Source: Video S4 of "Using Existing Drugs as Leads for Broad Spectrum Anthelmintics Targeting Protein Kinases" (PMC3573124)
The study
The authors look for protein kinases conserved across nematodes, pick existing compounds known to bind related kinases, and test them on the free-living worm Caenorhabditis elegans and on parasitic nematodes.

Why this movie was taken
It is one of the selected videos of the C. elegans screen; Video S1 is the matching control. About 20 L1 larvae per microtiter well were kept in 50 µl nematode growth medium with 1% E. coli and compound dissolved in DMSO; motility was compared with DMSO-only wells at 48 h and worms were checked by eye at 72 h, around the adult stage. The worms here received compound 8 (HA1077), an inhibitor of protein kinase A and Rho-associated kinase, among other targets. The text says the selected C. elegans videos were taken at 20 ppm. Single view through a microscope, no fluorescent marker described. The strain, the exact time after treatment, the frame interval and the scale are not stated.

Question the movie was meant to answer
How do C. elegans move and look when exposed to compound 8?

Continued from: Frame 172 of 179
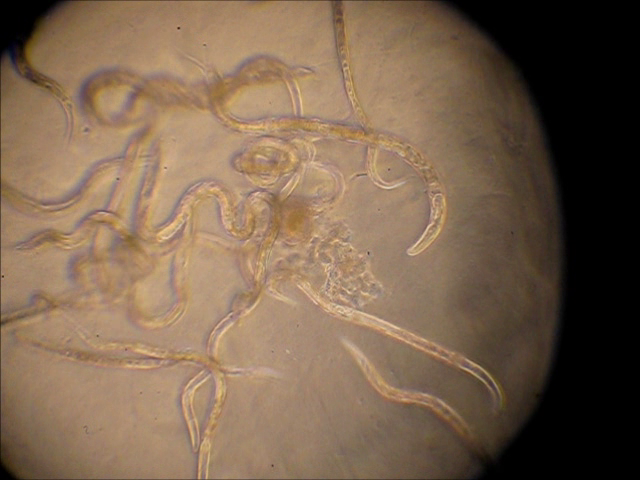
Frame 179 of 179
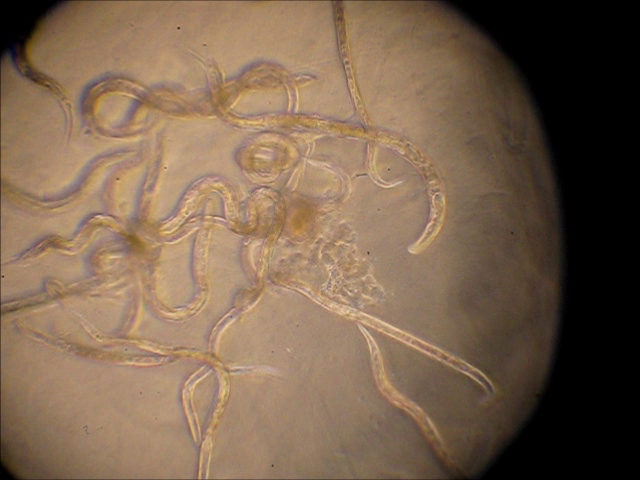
The motor circuits under HA1077 are still starting new bends as the movie ends. The looped worm's slender limb, just straightened, bows steadily away from the clump into a broad arc while the upright body beside it barely bends. Renewed contraction along one side would produce this, so the straightening was a phase, although compression from the ring or tangle could also buckle it.

In the tangle, the blurred knot opens into a small coil and the U-shaped loop shifts toward the clump, keeping its overall shape. It may be carried by a neighbour, and returning focus explains some of the clarity. The bottom worm swings its tapered end up to the free worm below the clump, whose own terminal hook opens and then re-forms.

These animals are therefore not uniformly paralysed: alternation persists, unevenly, with trunk bending limited in the tangle. Worms in the DMSO control are also tangled and hold bends, but from one frame to the next the control field changes about twice as much for the area its worms cover. HA1077 may therefore slow bending, provided the two movies share a frame interval, which is not stated. Visible bending does not reveal how strongly its kinase targets were inhibited.

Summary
Each C. elegans bends when motor neurons excite body-wall muscle on one side while the opposite side relaxes. Its pressurised, cuticle-bound body helps convert that contraction into a curve. Under HA1077 this system kept working, but unevenly among worms. The blurred lower-left worm cycled most clearly: it threw arcs to the same side near frames 9, 31, 49 and 63, straightening or reversing between them, then largely left view. The looped worm near the upper edge made a broad bend at frame 31, a return stroke at 35, a ring at 138 and renewed limb bending at 179, although overlap makes ownership uncertain. The long worm flexed its head inward every 10–17 frames from frame 40 on, sometimes bending it the other way (frame 103), while its rear bent at the crossing around frames 117–130. The bottom worm alternated holds with strokes at frames 49, 72, 86 and 117. Tangled worms acted mainly at their ends until their main loops rearranged at 165–172, perhaps pulled by neighbours. The worms look turgid throughout, with no obvious loss of body integrity. Real times are unavailable.

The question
The movie answers the question partly. Worms exposed to compound 8 look intact and are not uniformly paralysed: they curl, hook, loop and sometimes reverse whole-trunk bends (frames 9, 31–35, 49, 72, 144, 155). Uneven activity, tangling around a clump and held postures are not by themselves drug effects, because the DMSO control (Video S1) shows all three. In other work, untreated worms in liquid alternate swimming with rests in a sharply bent posture (PMC7478975). What differs is pace: the control field changes about twice as much from frame to frame, relative to worm area, while over 64 frames the two movies change almost equally. This fits slower, not absent, bending under HA1077, but the frame interval is unstated and crowding and focus differ. The control also contains an egg-like body and much smaller worms beside large ones; none is obvious here. That could reflect delayed growth or reproduction, or simply which part of the well was filmed. The movie cannot identify which kinase is responsible.

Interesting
1. The worm entering from the upper edge keeps nearly the same hooked end beneath the long worm in frames 1, 31, 104, 144 and 179. Weak drive, contact or ordinary rest could explain this; in the control, one worm likewise keeps a closed ring from about frame 79 to the end. Confidence that HA1077 causes it is low. Touching isolated worms, with and without drug, would distinguish quiescence from paralysis.

2. The long worm's blunt tip is its head, since a pharynx-like tube ends there at the granular gut. It flexes rhythmically while the mid-body changes little. Head circuits may resist HA1077 better than trunk circuits, or foraging may simply continue during a pause. The local rhythm is clear; its cause is uncertain. Calcium imaging in head and trunk muscle, including in kinase mutants, could test this.

3. Several worms remain anchored beside the clump despite bending, and bodies cross persistently near the upper edge. Untreated worms also gather and cross near a clump, so food attraction or adhesion may be enough, without ineffective propulsion. Confidence is moderate for poor displacement and low for its cause. Tracking single worms with and without bacteria, at several doses, would separate these explanations.

